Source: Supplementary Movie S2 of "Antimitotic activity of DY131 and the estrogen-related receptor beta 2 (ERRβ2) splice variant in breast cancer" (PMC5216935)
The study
The authors treat human breast cancer cell lines with DY131, a synthetic ligand of the estrogen-related receptors beta and gamma, and examine growth, the cell cycle and mitosis.

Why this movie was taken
It belongs to a live-imaging set comparing DY131 with DMSO and with two reference compounds, flavopiridol and paclitaxel. This one is probably 250 nM paclitaxel, a microtubule stabilizer. MCF7 cells stably express the histone marker H2B-GFP (green, chromatin). They were held in 100 nM nocodazole for 18-22 h, washed, and put in the test medium. Spinning disk confocal, 20X objective; 10-plane stacks, 1 µm apart, at each time point. White arrows mark cells of interest. The right side shows an enlarged clock (h:min:s), from 0 to about 6 h 15 min; frames average about 7 min apart. Scale bar at lower left, length not legible.

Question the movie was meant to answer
What happens to the chromatin of the marked cells over time after release into this medium?

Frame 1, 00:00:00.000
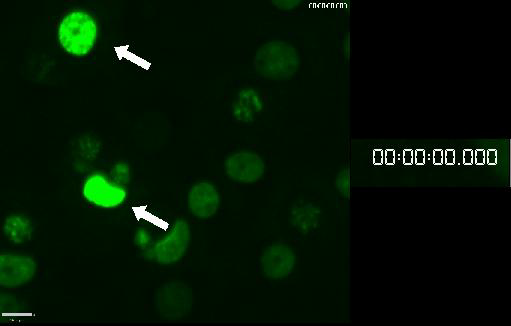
These MCF7 breast cancer cells carry H2B-GFP, a fluorescent histone built into nucleosomes, so the signal follows DNA as it condenses, moves and is repackaged. Normally, chromosomes condense, microtubules capture their kinetochores, and the spindle checkpoint delays anaphase until all are attached. Nocodazole depolymerizes microtubules, so cells entering mitosis during the 18-22 h block arrest without a spindle; washing it out lets tubulin repolymerize. The experiment asks what the chromatin does next in the test medium. If this is paclitaxel, microtubules should regrow but be over-stabilized, and known outcomes include prolonged arrest or exit without proper segregation; if it is the DMSO control, many arrested cells should recover and divide.

At release the population is mixed. The upper marked cell has a large, round nucleus with a sharp border, textured chromatin and dark gaps that are probably nucleoli, so it looks like interphase, perhaps late G2, rather than arrested mitosis. The lower marked cell has a smooth, bean-shaped chromatin mass, but saturation hides whether its chromosomes are condensed. Several neighbours hold compact, knobbly clusters of chromatin with no smooth nuclear edge, consistent with prometaphase arrest. One very dim cell beside the upper marked nucleus holds a short bar inside a pale, round outline, possibly chromosomes gathered into a plate seen edge-on. Most other cells have smooth oval interphase nuclei. Small bodies beside some nuclei could be micronuclei or fragments from earlier faulty mitosis. Brightness differences between cells probably reflect reporter expression more than compaction.

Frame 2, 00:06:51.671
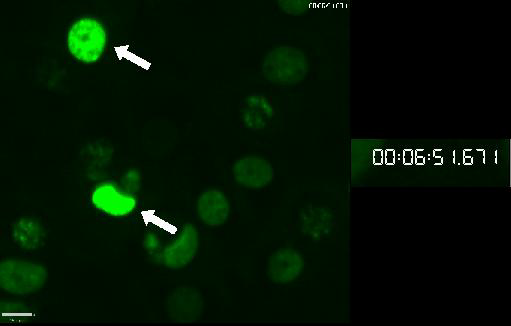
Within seven minutes of washout, the cells with clumpy chromatin have begun to loosen their chromosome clusters. The knots at left, near the right edge and just above the lower marked cell are each wider and less dense than at release, spreading by roughly 5-10 percent, while smooth interphase nuclei keep their size. In other cells, microtubules begin to regrow within minutes of nocodazole removal, so new microtubules probably push or pull the chromosomes apart, although microtubules are unlabelled and a small focus change could add to the effect. Attachment and alignment usually take tens of minutes, so this early loosening does not yet distinguish paclitaxel from DMSO.

No cell has entered anaphase or rebuilt a nucleus. The very dim cell beside the upper marked nucleus keeps its short bar. The whole population shifts together, which is stage drift rather than migration. The upper marked cell keeps its sharp, rounded nuclear border and the dark, probably nucleolar gaps inside it, so it still fits interphase. The lower marked cell holds the same bean-shaped mass with the dimmer body in its concavity.

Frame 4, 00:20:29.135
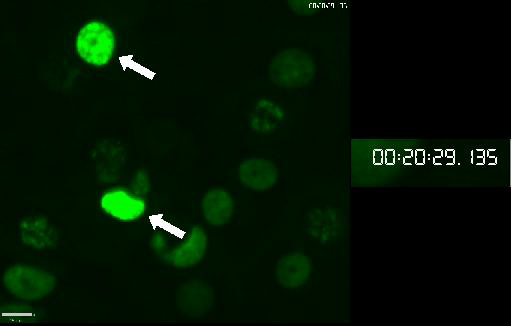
Twenty minutes after washout, the cells with clumpy chromatin have spread their chromosomes outward into looser, more open arrangements. The cell at left has opened from a tight knot into separate clumps about a fifth wider than at release; the upper right cell now forms a ring around a dark centre, and the cells near the right edge and above the lower marked cell have also widened. Interphase nuclei have not changed size, so focus alone is an unlikely cause. Prometaphase chromosomes can spread like this around regrowing microtubules, pushed outward along chromosome arms or drawn toward poles, but microtubules are unlabelled. The shared movement soon after washout favours live, arrested mitoses over nuclei fragmented by earlier slippage.

None of these spread cells has formed a plate or separated its chromosomes; only the very dim cell beside the upper marked nucleus holds a plate-like bar, and it has not split. The upper marked nucleus stays round and sharply bordered. Its dark gaps look slightly crisper, but without thread-like chromosomes this is better read as a small focus or rotation change than as entry into prophase. The lower marked cell keeps one smooth chromatin mass, its notch a little shallower. Paclitaxel and DMSO both remain possible.

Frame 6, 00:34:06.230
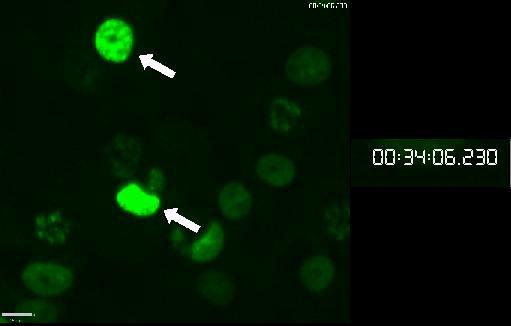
Thirty-four minutes after washout, the clumpy cells hold their chromosomes in open rings, and the outward spreading has nearly stopped. The cell at left has its clumps around a gap, and the upper right cell keeps an open ring around a dark centre. Neither gathers its chromosomes into a plate or fuses them into a smooth nucleus. Chromosomes that spread and then stay spread probably have microtubules but not the balanced, two-sided attachments that bring them to an equator; a ring can also form around a monopolar or disorganised spindle. Other cells often reach metaphase by about this time after nocodazole release, but timing varies, so this persistence only weakly favours paclitaxel over DMSO.

The very dim cell beside the upper marked nucleus keeps its bar without splitting it. The upper marked cell still keeps its chromatin inside a round, sharp boundary with the same dark, probably nucleolar gaps, so its interphase reading holds and nothing suggests entry into prophase. In the lower marked cell the notch is distinct again, so the slight flattening was probably a fluctuation in focus or orientation rather than progressive remodelling.

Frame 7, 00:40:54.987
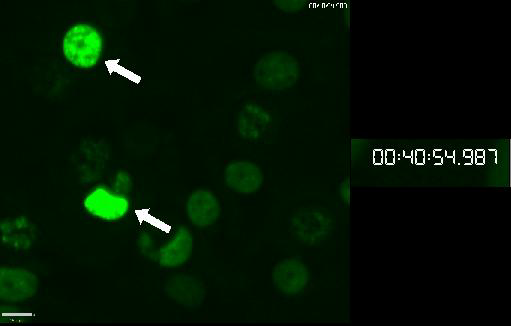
Forty-one minutes after washout, the chromatin of both marked cells is essentially unchanged, and no visible cell has reached anaphase. The upper nucleus keeps its sharp border and the same pattern of dark, probably nucleolar gaps. The lower cell keeps its notched mass with the dimmer body in the concavity; this pairing has outlasted the shared stage drift, so the two probably belong to one misshapen or multilobed nucleus, or to close neighbours.

The clumpy cells have not resolved either. The upper right cell's ring looks less open, with its stronger clumps to one side, but a small focus change could explain this, and no plate has formed. The cell near the right edge, a compact cluster at washout, now holds dim clumps in a wide ring around a darker centre. It has followed the same course as the cell at left, so spreading into a ring is a shared response to release and most likely reflects scattered prometaphase chromosomes. Their failure to gather again fits paclitaxel slightly better, but slow recovery in DMSO remains possible.

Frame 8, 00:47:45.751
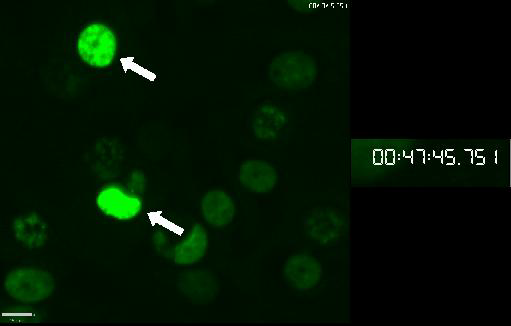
Forty-eight minutes after washout, neither marked cell has changed its chromatin state, and no visible cell shows separating chromosomes. The upper nucleus keeps its sharp edge and dark, probably nucleolar gaps. The lower cell keeps its notched mass and dimmer companion, and its slightly deeper notch is within the earlier fluctuation.

The cell at left still holds discrete clumps in a rough ring around darker gaps. The upper right cell again shows a more open ring, so its apparent closing last time was probably a focus effect. Chromosomes can form such rings around a developing or monopolar spindle. In the very dim cell beside the upper marked nucleus, the bar has become shorter and blurrier without splitting in two. By this time after release, a cell in the study's companion movie that is probably the DMSO control had gone from a metaphase plate to anaphase. The persistent rings here therefore suggest that microtubule attachments are not yet productive, as over-stabilization by paclitaxel could cause, though cells recover at different speeds.

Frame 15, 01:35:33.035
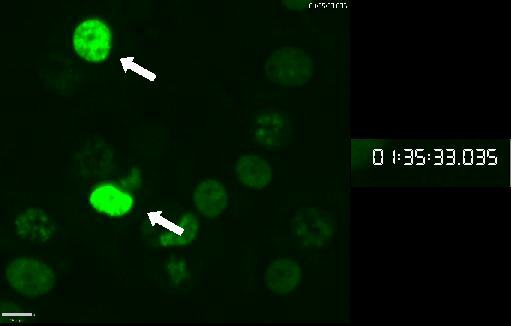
A neighbour below the two marked cells has probably entered mitosis. Its dim, smooth oval nucleus was still intact at about 1 h 08 min, but by 1 h 15 min its chromatin was smaller, brighter and notched, and since about 1 h 22 min it has been a compact, ragged cluster. This fits chromosome condensation and nuclear envelope breakdown. It has not formed a plate, and early apoptosis is a less likely alternative because the cluster has ragged projections rather than smooth, round fragments.

This cell is a useful comparison. The older clumpy cells also began as compact clusters at washout and then opened into rings, so they are probably mitotic cells further along the same failed alignment, although slippage in some of them cannot be excluded without a cyclin B or envelope marker.

The upper marked nucleus remains in interphase. The lower one has a shallower notch and now shows a small dark gap, probably a nucleolus, favouring interphase there too, while its dimmer companion has become irregular. Treatment remains undecided.

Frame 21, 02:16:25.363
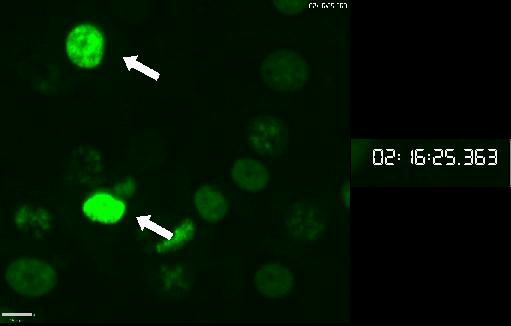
A second neighbour, beside the lower arrow, has probably entered mitosis. Its bean-shaped nucleus became brighter and coarsely clumped around dark gaps by about 1 h 42 min, then drew into the narrow, ragged band it has kept since about 1 h 56 min. This fits condensation, envelope breakdown and gathering toward a plate, though the arrow partly covers it and nuclear collapse is possible.

The earlier mitotic cell has opened its compact cluster into an H and then an X, with the arms still joined, and a pale haze now fills a rounded outline around them. Such branched plates are known from multipolar spindles, in which several poles pull chromosomes along intersecting axes. Paclitaxel and other clinically used microtubule drugs cause multipolar spindles in breast cancer models (PMC10602348), but so can extra centrosomes or recovery from nocodazole, so the shape favours paclitaxel without proving it.

The clumps of the cell at left have regrouped into a looser, gapped arrangement, as expected if its chromosomes are still moving in mitosis. Both marked nuclei remain intact and apparently in interphase. No anaphase is visible.

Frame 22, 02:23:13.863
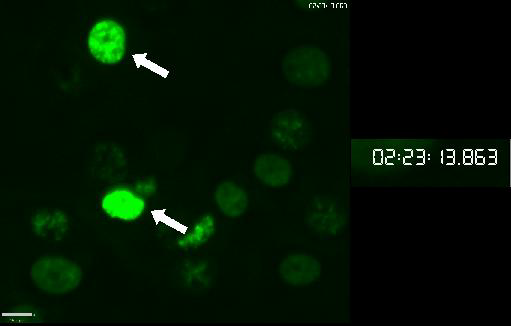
The two cells that recently entered mitosis are still held before anaphase. The chromatin beside the lower arrow is now less covered and forms a knobbly, uneven band with a bulky end and loose clumps, rather than a tight plate. Nuclear collapse is therefore less likely, and some chromosomes are probably still incompletely aligned. The neighbour below keeps its joined, radiating arms, so its branched arrangement is not a momentary tumble. Unstable or multipolar attachments could keep the spindle checkpoint active in both, but neither spindle nor checkpoint is labelled, and a delay this short does not identify paclitaxel.

The clumps in the cell at left are again arranged around a gap, too small a change to show progress. The lower marked nucleus keeps its small dark gap, while its companion looks more knobbly, perhaps from lobing or focus. The upper marked nucleus is slightly coarser in texture but sharply bordered, with no convincing prophase.

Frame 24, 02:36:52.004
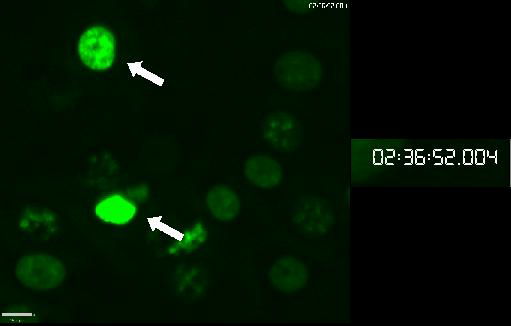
The two cells that entered mitosis during the movie are still held before anaphase, now about 80-90 minutes (lower neighbour) and 55 minutes (beside the arrow) after their chromatin visibly condensed. The lower cell keeps its crossed arms, which look slightly looser and more beaded, but no two masses move apart. The other keeps an uneven band with bumps and a trailing clump, so its chromosomes have not settled into a tight plate. Unperturbed cultured cells often reach anaphase within about an hour, so the lower cell's delay is becoming notable. Persistent faulty attachments are a probable cause, consistent with paclitaxel but also with spindle damage left by nocodazole.

The clumps in the cell at left shift toward one side without forming a plate. In the very dim cell beside the upper marked nucleus, the chromatin has drawn into a curved mass and then blurred, too faintly to tell mitotic exit from loss of focus. The upper marked nucleus remains in interphase. The lower one has lost its visible notch and dark gap, probably through rotation, focus or saturation, so that gap is weaker evidence for a nucleolus than I suggested. Its companion looks smoother again, so its earlier knobbliness was probably not lasting remodelling.

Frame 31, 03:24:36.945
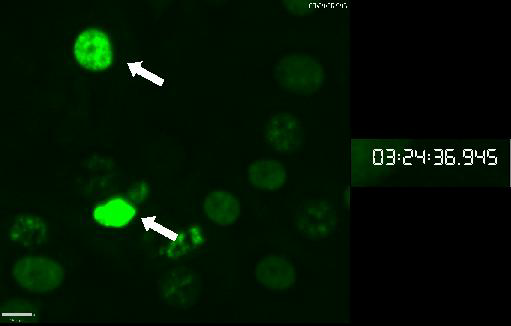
Both cells that entered mitosis during the movie are losing their chromosome arrangement rather than refining it for anaphase. The lower neighbour kept its crossed arms until about 2 h 50 min. Its chromatin then loosened into dim streaks and dots within a pale haze, now spread over a rounded, nucleus-sized area. The haze was already present around the intact arms, so it more likely marks the rounded mitotic cell or out-of-focus chromosomes than decondensing chromatin. Two hours after condensation, this could be chromosomes scattering on a failing multipolar spindle or early mitotic slippage, in which cyclin B is lost without segregation. No smooth nucleus has formed, so slippage is unproven.

Beside the lower arrow, the band broke into several clumps by about 3 h 10 min, with a persistent gap near one end. These clumps have not travelled apart as two sets, so faulty attachments or cohesion fatigue are likelier than ordinary anaphase. Such failure favours paclitaxel more than before, though nocodazole damage remains possible.

The very dim cell beside the upper marked nucleus faded from view by about 2 h 50 min, through flattening, death or loss of focus. Both marked cells show no division; the upper remains in interphase.

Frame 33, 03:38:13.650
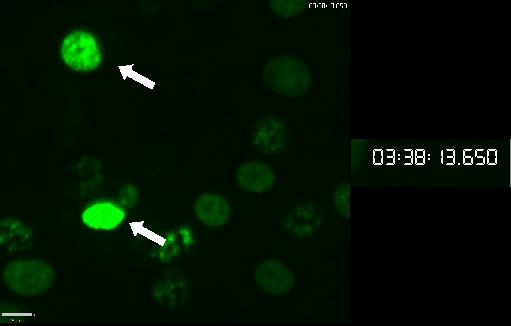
Neither cell that entered mitosis during the movie has recovered or divided. The lower neighbour still shows short, crossing streaks of chromatin and small clumps, partly joined, over a nucleus-sized area. It increasingly resembles the older clumpy cells, supporting the idea that they too are mitoses that failed to align their chromosomes. Chromosomes could be held on a disorganised spindle, or beginning to form micronuclei after slippage; with no smooth nuclear edges and no envelope or cyclin B marker, slippage remains unproven.

Beside the lower arrow, the clumps and the gap persist about 28 minutes after the band broke up, without moving apart as two sets. Normal anaphase separates sister sets within minutes, so this further favours faulty attachments or cohesion fatigue. Paclitaxel fits, but nocodazole damage is not excluded.

Both marked cells remain undivided. The lower one's smoother oval outline and its companion's rounder shape are within earlier fluctuations.

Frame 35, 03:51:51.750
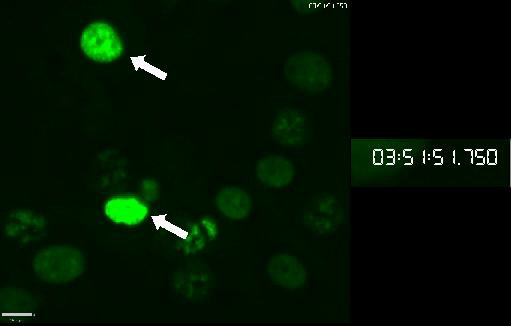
Neither cell that entered mitosis during the movie has divided or rebuilt a smooth nucleus, about 2 h 35 min (lower neighbour) and 2 h 10 min (beside the lower arrow) after condensation. The lower neighbour's chromatin keeps short, bright streaks, now roughly at right angles, within the same rounded, hazy area. Chromosomes are probably still shifting on a disorganised spindle rather than settling into micronuclei, though focus could also change their look. Beside the arrow, the gap between clumps remains, with one end group now curved. The two groups have not travelled apart, so ordinary anaphase is still unlikely.

The older clumpy cell at upper right now shows branching streaks instead of scattered clumps. If real, this argues against fixed fragments left by slippage, but it is a small change in a dim cell.

The upper marked cell remains in interphase. The lower one's outline is slightly scalloped, but saturation hides whether its chromatin is condensing or its nucleus is only changing shape.

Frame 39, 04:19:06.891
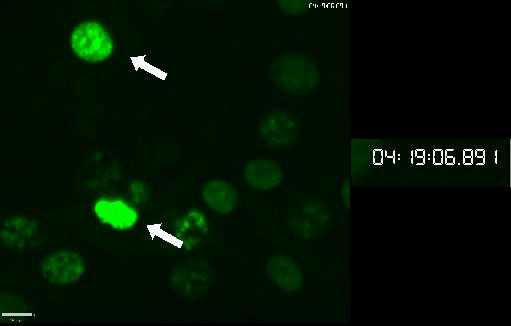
A third cell, the neighbour below and left of the lower marked cell, is probably entering mitosis. Its large, smooth oval nucleus was intact until about 4 h 12 min, then became smaller, brighter and coarsely granular within one frame. The outline is still oval, which fits late prophase, with condensin compacting chromosomes before or around envelope breakdown. A much dimmer cell, between the two marked cells and to one side, probably began slightly earlier: its smooth round nucleus was visible at about 4 h 05 min and is now a small, ragged cluster. Cells can therefore still enter mitosis in this medium; the failure so far comes later, at alignment and segregation.

Beside the lower arrow, the separated clumps rejoined into a ring from about 4 h 05 min. This argues strongly against anaphase and suggests chromosomes still moving on a faulty spindle. In the lower neighbour and the upper right cell, streaks and specks remain within a rounded haze. That haze is no stronger than about an hour ago, so it gives no sign of progressive decondensation after slippage.

Both marked cells remain undivided, the upper one in interphase.

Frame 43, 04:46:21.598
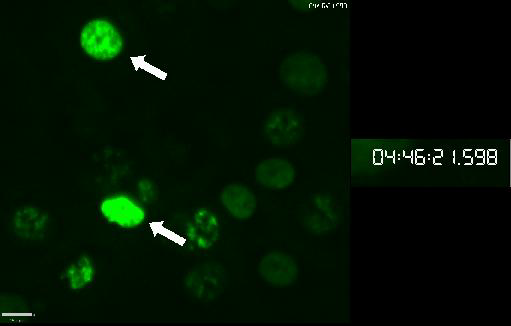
The third cell has now completed entry into mitosis. Its granular oval lost its smooth edge by about 4 h 26 min, then drew into a compact, brighter, notched cluster by about 4 h 33 min, with small bits projecting to one side. Its chromatin now covers about a third of its interphase area. This fits envelope breakdown followed by chromosomes being gathered inward, probably by microtubules, and confirms the prophase reading. It has formed no tight plate yet, but about 20 minutes of prometaphase is still unremarkable. The very dim cell that entered slightly before it also keeps a small, ragged cluster, now inside a dark, rounded cell outline.

The cell beside the lower arrow, about three hours after condensation, keeps its beaded ring with several dark gaps and a rounded outline. The chromosomes may still be held around a faulty spindle, or the cell may be slipping out of mitosis and forming a lobed nucleus; no smooth membrane-like edges settle this.

The lower neighbour keeps streaks within a steady haze, so nothing there shows progress toward a decondensed nucleus. Both marked cells remain undivided, the upper one in interphase.

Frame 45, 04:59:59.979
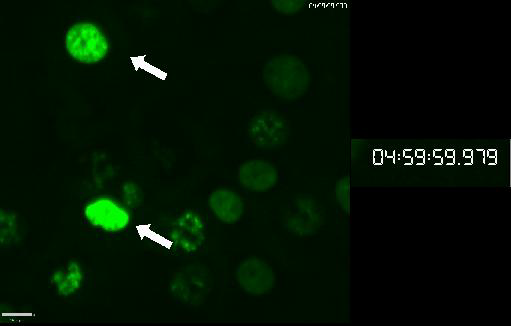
The third cell to enter mitosis is now opening its chromosome cluster into branches instead of packing it into a metaphase plate. Its notch had deepened into a V by about 4 h 53 min, and the chromatin now forms knobbly lobes around a cleft, still joined at the base. This is about 40 minutes after condensation, and the first cell took a similar, multi-armed form at a comparable stage. The repeat makes multipolar or otherwise disorganised spindles likelier than a chance tumble. This cell was still in interphase four hours after washout, so direct spindle damage by nocodazole is a weaker explanation than continuing paclitaxel action, although extra centrosomes or a defect carried over from the block could also do this.

The cell beside the lower arrow keeps its ring, with somewhat finer, more even beads but no smooth nuclear edge, so slippage remains unproven. Both marked cells remain undivided, the upper one in interphase.

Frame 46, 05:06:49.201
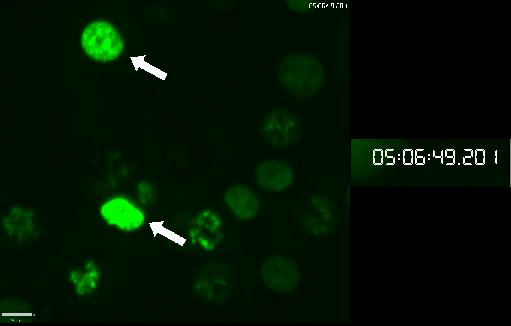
The third cell to enter mitosis still holds its chromosomes in a branched cluster, about 47 minutes after condensation. Its knobbly lobes remain joined at the base around the cleft, with no tight plate and no sets moving apart. Because the arrangement has persisted, a passing tumble is less likely, and chromosomes pulled toward more than two poles remain the probable cause, though the spindle is unlabelled.

The cell beside the lower arrow keeps its beaded ring. The beads are a little more separate and the central gap is more open, within earlier fluctuations, and no smooth nuclear edge has formed.

In the upper right cell, branching streaks are visible within the dim rounded outline, as they have been in many frames since about 3 h 52 min. They are probably real chromatin strands that come in and out of focus, so they do not by themselves show whether the cell is still mitotic or has slipped.

Both marked cells remain undivided, the upper one in interphase.

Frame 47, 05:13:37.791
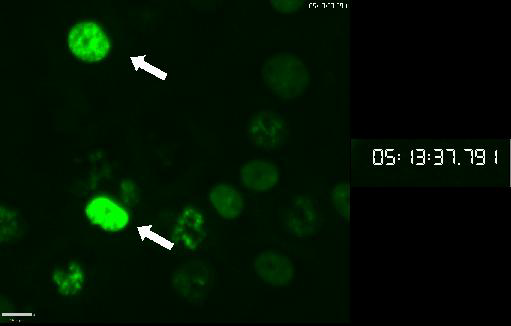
The third cell to enter mitosis is still held before anaphase, about 54 minutes after condensation. Its lobes remain joined at the base around the cleft but look a little broader and more grainy, as the cluster slowly opens. No plate has formed and no sets have separated, so persistent faulty attachments remain the probable cause.

The cell beside the lower arrow keeps its beaded ring, with no smooth nuclear edge. In the lower neighbour, fewer specks stand out, but the surrounding haze has not strengthened, so focus or rotation explains this better than decondensation after slippage. The upper right cell's branching strands persist, supporting real chromatin structure.

The lower marked nucleus again shows a small dark gap near its centre, so I discounted a nucleolus too strongly; interphase is again the likelier reading. The upper marked cell also remains undivided and in interphase.

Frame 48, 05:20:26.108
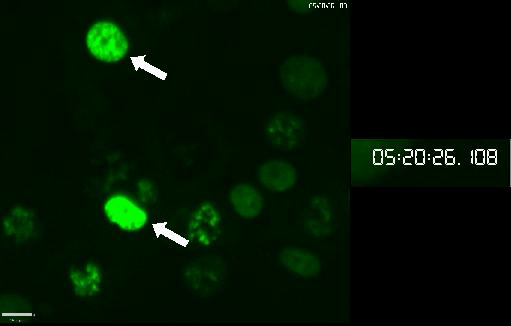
The third cell to enter mitosis is still failing to reach anaphase, now about an hour after its chromatin condensed. Its knobbly lobes surround the same cleft and remain joined at the base. The grainier look has not progressed to scattering, so the cell is probably still held by the spindle checkpoint with chromosomes caught on a branched, faulty spindle.

The cell beside the lower arrow keeps its beaded ring with no smooth nuclear edge, so its state is unchanged and slippage is still unproven. In the lower neighbour, streaks are fainter against the haze, but they remain and the haze itself is no brighter, so this is within earlier fluctuations and does not show decondensation. The upper right cell shows mostly separate dots where strands were visible, also within its earlier fluctuations.

The lower marked nucleus keeps a fainter version of its central gap, and both marked cells remain undivided, with the upper one in interphase.

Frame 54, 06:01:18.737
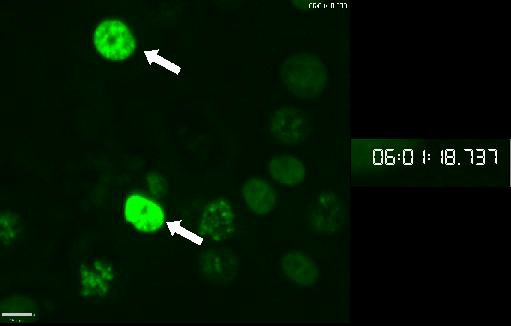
One of the oldest clumpy cells, just above the lower marked nucleus, has probably slipped out of mitosis. Its clumps were still distinct at about 5 h 27 min, then blurred by 5 h 34 min and spread into several dim, smooth-edged bodies by 5 h 41-5 h 48 min, more than five hours after washout. The dimmer body beside the marked nucleus stayed equally bright, so a general focus change is unlikely. Several small nuclei are a known result of slippage after microtubule drugs (PMC6274067), but the cell moving out of focus or dying remains possible without an envelope marker.

The third cell to enter mitosis has opened its cluster into knobbly arms, radiating from a joined centre since about 5 h 40 min, without reaching anaphase 1 h 40 min after condensation. The first cell passed through a similar branched stage, so the repeat in a late-entering cell favours continuing paclitaxel action over nocodazole damage.

The cell beside the lower arrow now has finer, dimmer beads within a rounded outline, which could be focus. Short streaks stand out again in the lower neighbour. The lower marked nucleus's central gap has become larger and clearer, supporting a nucleolus and interphase. The upper marked nucleus likewise shows a distinct central gap; neither has divided.

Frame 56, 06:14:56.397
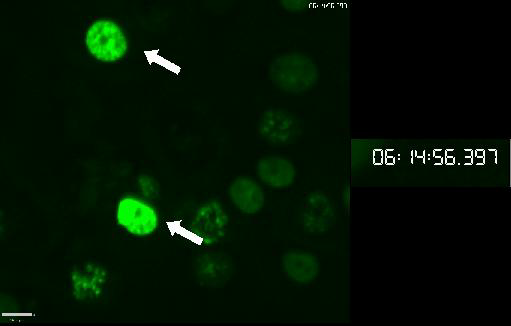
The third cell to enter mitosis is still held before anaphase, nearly two hours after condensation. Its arms remain joined through a central mass but look more beaded, over about the same area as a quarter of an hour ago, with no plate and no paired sets. It has therefore reached the branched stage of the first cell without yet showing that cell's later dispersal.

The cell beside the lower arrow again shows coarse clumps around open gaps, so its finer look was probably focus. Slippage there remains unproven after more than four hours. The lower neighbour keeps a bright central streak within its haze, so it has not formed a uniform, decondensed nucleus. The cell above the lower marked nucleus remains a group of several dim, smooth bodies, so its probable exit into small nuclei was not a momentary blur.

Both marked nuclei keep their central, probably nucleolar, gaps, so they apparently stayed in interphase for the whole 6 h 15 min. Four unmarked cells, one very dim, probably entered mitosis and none visibly divided. That fits paclitaxel better than DMSO, but a few cells without a spindle marker cannot identify the treatment.

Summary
Mitosis needs condensed chromosomes captured by dynamic microtubules; the spindle checkpoint normally blocks anaphase until attachments are sound. Here H2B-GFP reports chromatin only, so spindle and checkpoint states are inferred. At washout, most MCF7 cells had smooth interphase nuclei, while several held compact, knobbly chromosome clusters. Over the first 20-40 min these opened into rings 10-20 percent wider, while interphase nuclei kept their size, so they were probably arrested mitoses responding to regrowing microtubules. None of these rings became a metaphase plate. One, above the lower marked cell, blurred and spread into several smooth bodies at about 5 h 34-5 h 48 min, probably slippage into small nuclei. A very dim cell held a plate-like bar early and faded by 2 h 50 min, its fate unclear.

Four unmarked neighbours probably entered mitosis: at about 1 h 08-1 h 15 min, 1 h 35-1 h 42 min and 4 h 12-4 h 19 min, plus a very dim one at 4 h 05-4 h 19 min. The first drew its chromatin into a compact cluster, opened it into an X and dispersed it into streaks by 3 h 25 min. The third reached a similar branched form by 5 h 40 min and was still joined at the end. The second formed an uneven band that broke up by 3 h 10 min and became a gapped ring from about 4 h 05 min. Faulty, probably multipolar, spindles would explain this. Entry therefore still worked, but alignment and segregation failed, and no anaphase was visible in any cell.

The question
The movie answers partly. The marked cells' chromatin stayed in intact, undivided nuclei from 0 to 6 h 15 min. The upper nucleus kept its sharp border and dark gaps throughout, so interphase is well supported. The lower one began notched and saturated, became more oval, and showed a clear central gap by 6 h 01 min, so interphase is likely, though its earlier state is less certain. Frames at 0, 47 min, 3 h 25 min, 5 h and 6 h 15 min show this. Failed mitosis appears only in unmarked neighbours. In the companion movie that is the DMSO control by file order, one cell reached anaphase 48 min after washout and another went from prophase to anaphase in about an hour, so the failure here does not look like the control. The same footage is also filed as the flavopiridol movie; that drug inhibits CDK1 and blocks entry into mitosis (PMC10673037), so repeated entry and long arrest fit paclitaxel better. Without a spindle marker, the treatment remains unproven.

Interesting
1. Branched chromatin appeared in two cells entering about three hours apart, and the first later dispersed. This suggests multipolar spindles that can fail, rather than simple arrest. Moderately sure. Test: image labelled tubulin and centrosomes alongside H2B, with DMSO washout and paclitaxel without nocodazole.

2. Clumpy cells mostly stayed mitotic-looking for six hours, with a steady haze that gave no sign of decondensation, yet one changed into several smooth bodies within about 20 minutes. Slippage may therefore be late and abrupt. Low to moderate confidence, since that cell was dim and could have moved out of focus. Test: follow cyclin B1 and a nuclear-envelope or nuclear-import reporter beyond six hours.

3. The lower marked nucleus lost its notch, became oval and revealed a central gap, without dividing. It could be a misshapen, perhaps tetraploid, nucleus rounding up after an earlier failed mitosis. Low confidence, since rotation and saturation could contribute. Test: use unsaturated three-dimensional imaging with lamin and nucleolar markers, track cells from before the block, and measure DNA content.

